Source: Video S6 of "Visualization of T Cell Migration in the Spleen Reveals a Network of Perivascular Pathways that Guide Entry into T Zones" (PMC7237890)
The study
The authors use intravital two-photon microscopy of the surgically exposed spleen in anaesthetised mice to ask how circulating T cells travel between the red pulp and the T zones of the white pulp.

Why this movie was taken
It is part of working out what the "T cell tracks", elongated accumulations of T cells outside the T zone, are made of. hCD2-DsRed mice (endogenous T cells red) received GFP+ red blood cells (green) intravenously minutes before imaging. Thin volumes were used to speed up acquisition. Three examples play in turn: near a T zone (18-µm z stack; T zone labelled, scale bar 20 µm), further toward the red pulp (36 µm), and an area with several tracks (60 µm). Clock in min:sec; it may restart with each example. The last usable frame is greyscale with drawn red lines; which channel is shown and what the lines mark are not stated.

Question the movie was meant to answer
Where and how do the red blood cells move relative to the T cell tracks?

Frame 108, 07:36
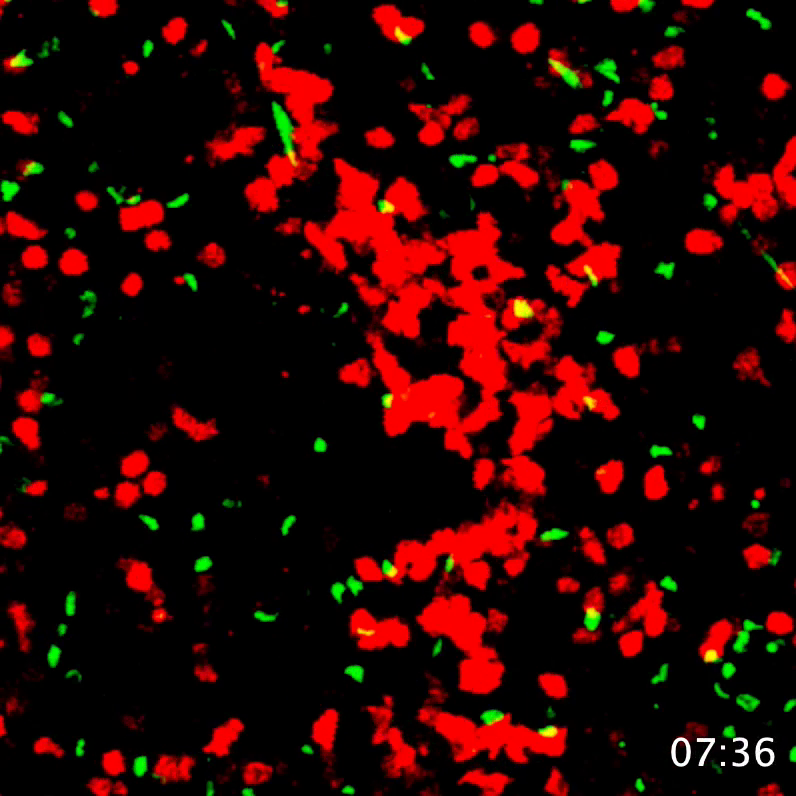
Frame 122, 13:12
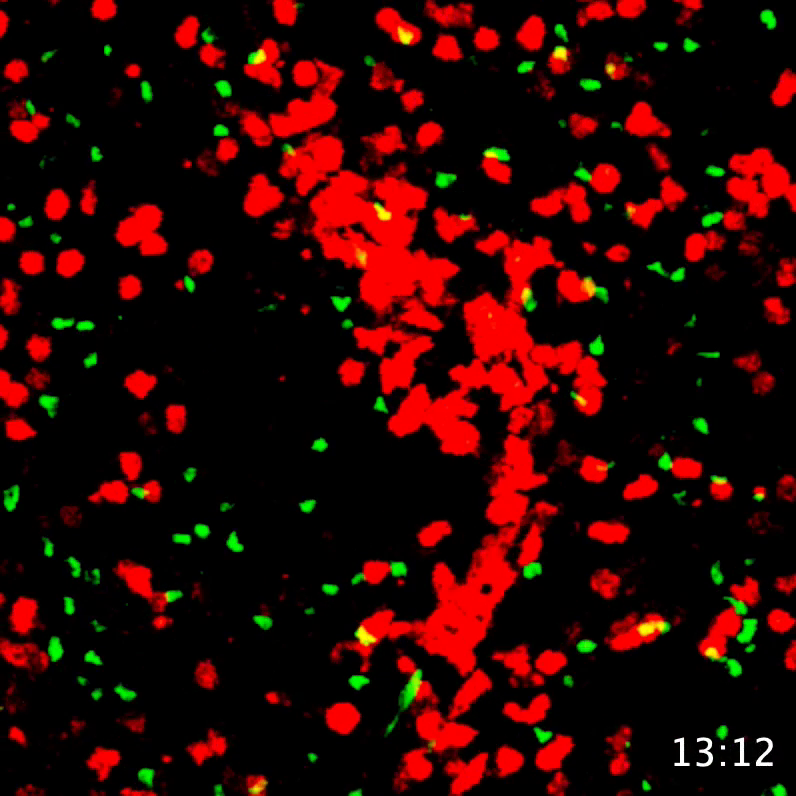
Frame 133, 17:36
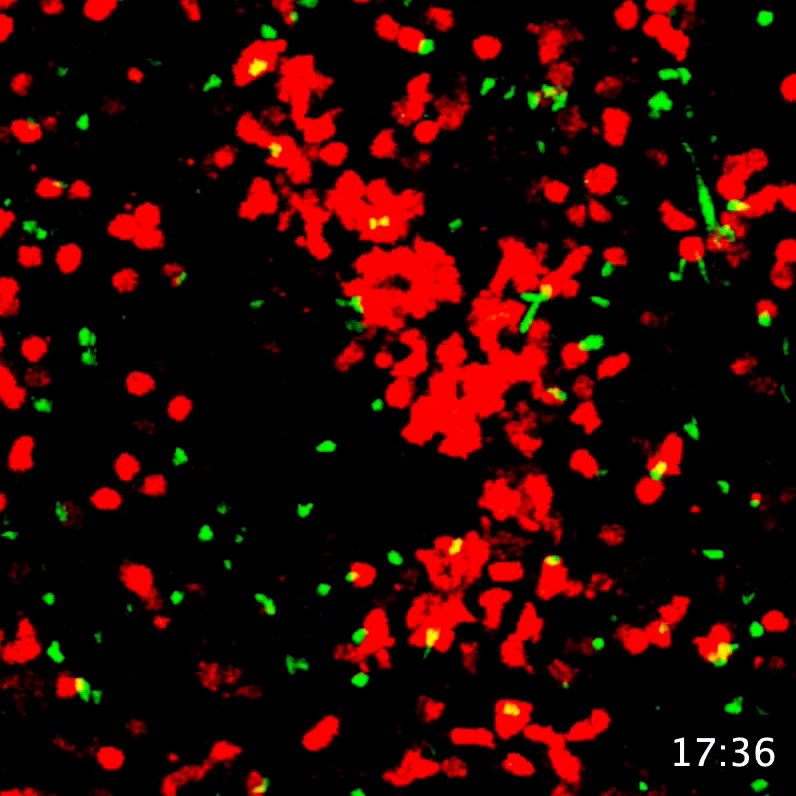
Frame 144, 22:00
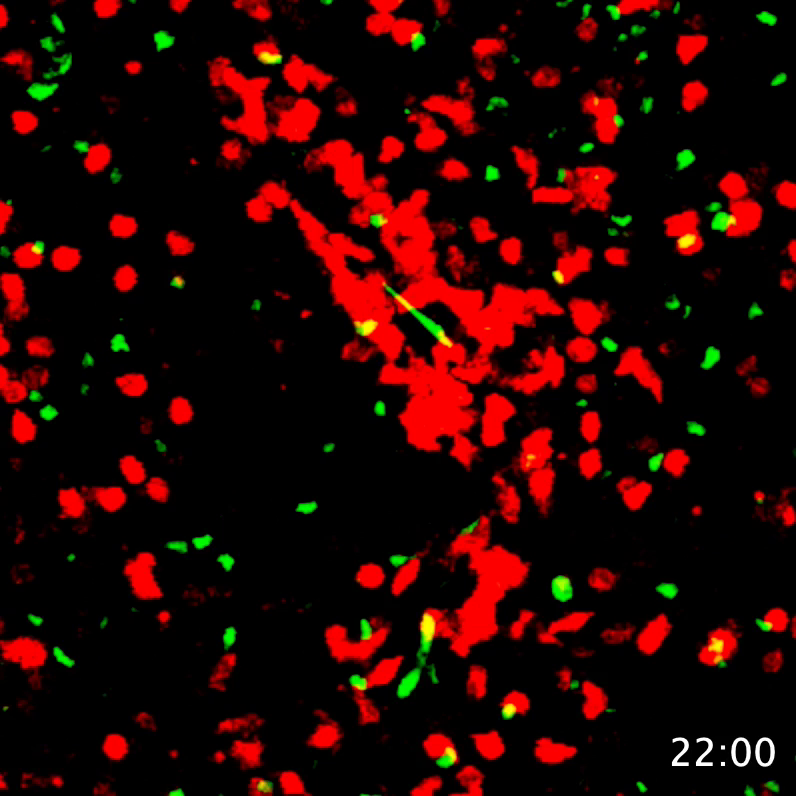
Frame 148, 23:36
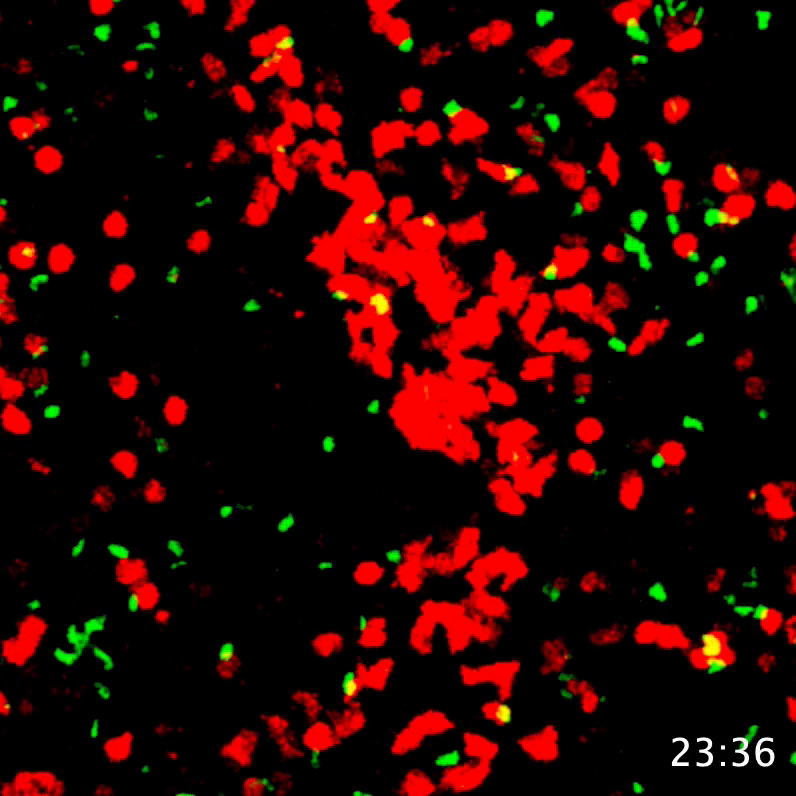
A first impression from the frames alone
A DsRed+ streak suggests a T cell carried by blood in the vessel inside the track. Seen (notes): at 14:48 a straight DsRed+ streak, close to 40 µm of it clear of other cells, lies near the 07:36 red cell route and is gone by 15:12. Crawling T cells in this track change place far more slowly. Inference: a T cell was swept through the lumen while others crawled outside, so one track may hold blood-borne and crawling T cells, possibly moving in opposite directions. Several stretched T cells in file remain an alternative, and it was seen only once.

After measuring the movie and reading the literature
One T cell probably caught in flowing blood
In a single frame of a spleen movie, one red streak beside the route of flowing red blood cells is probably a T cell swept along by blood and smeared by the scan, but no vessel wall was visible to prove it was inside the vessel.

First, what could not be shown. The movie is a z projection without a vessel dye in this field, its scan direction is unstated, and the event was seen once. So whether the streak lay inside the track's own vessel is inferred.

The T cell tracks of the spleen wrap blood vessels: T cells crawl on the outside while red cells race through the middle. The first reader noticed one red streak and asked whether a T cell can be seen in that bloodstream.

The streak is real: 1 of 58 testable frames. It appears only at 14:48 (frame 126), entering at the top edge and running about 34 µm through otherwise empty space before merging with resident cells. Along the red-cell route the longest one-frame red run is 33 µm, against 12 µm in the next best frame, and the same measurement recovers obvious red-cell streaks. Registration is steady and neighbours are undistorted, so it is not a tissue jerk.

What made it? It is about as wide along a scan line as a round T cell, yet far longer than any isolated T cell. Laser scanning lengthens a cell that flows with the slow scan. A crawling cell would have needed roughly 85 µm per minute. I put a cell in flow at about 80%, and in this track's own vessel at about 70%.

Three measurements weaken that. Its median offset is about 4 µm from the mean red-cell route, and only 19-26% of its new pixels lie inside the red-cell envelope, though it touches or overlaps the edge in 59-73% of columns; few red-cell streaks sample that stretch. Its tilt, which matches the red-cell streaks, is shared by 8 of 31 other elongated one-frame red objects, so it is little evidence. And a pinch divides it into two pieces, as two stretched cells in file might look. A neighbouring vessel also remains possible.

The event would be unsurprising. With 10^8 labelled red cells injected and textbook T cell counts, the 19 green pieces on this route predict about one T cell streak, to an order of magnitude. The paper already says arterioles release lymphocytes, shows T cells 'flying' in red pulp and explains red-cell streaks as cells in transit (Fig. S3). What remains new is one probable example along a track vessel.

The bolder idea, blood-borne and crawling T cells moving in opposite directions along one track, is untested: flow direction and T zone position are unknown here, and crawling drift is near zero in the upper track. No convincing second case was found in the other examples or five further movies, which are poorly suited to the search.

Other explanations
1) T cell flowing in a neighbouring vessel or open red pulp space beside the track lumen (about 10%): for, the 4 µm offset and pixels mostly outside the envelope; against, it touches or overlaps that envelope in 59-73% of columns. 2) Stretched crawling T cells in file (about 15%): for, the pinch, the narrow perpendicular width, and a tilt shared by 8 of 31 other elongated transient objects; against, neither piece exists 24 s before or after and no other of 58 frames gives a run over 46 px. 3) Tissue jerk or splice artefact (about 1%): registration and neighbours normal. 4) Non-T DsRed+ cell or fragment in blood (about 4%): not excluded, same mechanism.

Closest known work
Nearest: PMC7237890 (source, opened): same tissue, same red-cell streaks, flying T cells in red pulp; differs in not pointing out a T cell streak along a track vessel. What is left as new: one probable example. PMC6610068 (opened in passages): scanning along the flow lengthens red cells; brain, not T cells. PMC10761324 (opened in passages): splenic B cells caught in flow in red pulp sinuses; other cell type and vessel. PMC5741619 (opened in passages): MZ B cells migrate up shear flow; no T cell tracks. PMC13721799 (opened, no match for flow terms) and PMC11293686 (opened, no relevant passage). Tadayon 2019 and Arnon 2013 were not found in the searches and not opened.

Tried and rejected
Further red streaks in Examples 1 and 3: none (one 57 px candidate in Example 1 is ordinary stretched cells). Frame 101: field shift. Frame 125 at (346, 320): edge of a compact cell group. Envelope test: did not confirm the lumen (19-26% of pixels inside). Tilt as a discriminator: rejected, 8 of 31 controls match. Crawling direction: near zero in the upper track. Other movies: no hits in S4 and S7; two S5 frames viewed are ordinary cells; six top-ranking or selected hits in S1 and S8 viewed, none a flow streak (crawling, enlarged or merging cells); the remaining S1, S5 and S8 hits were not viewed.

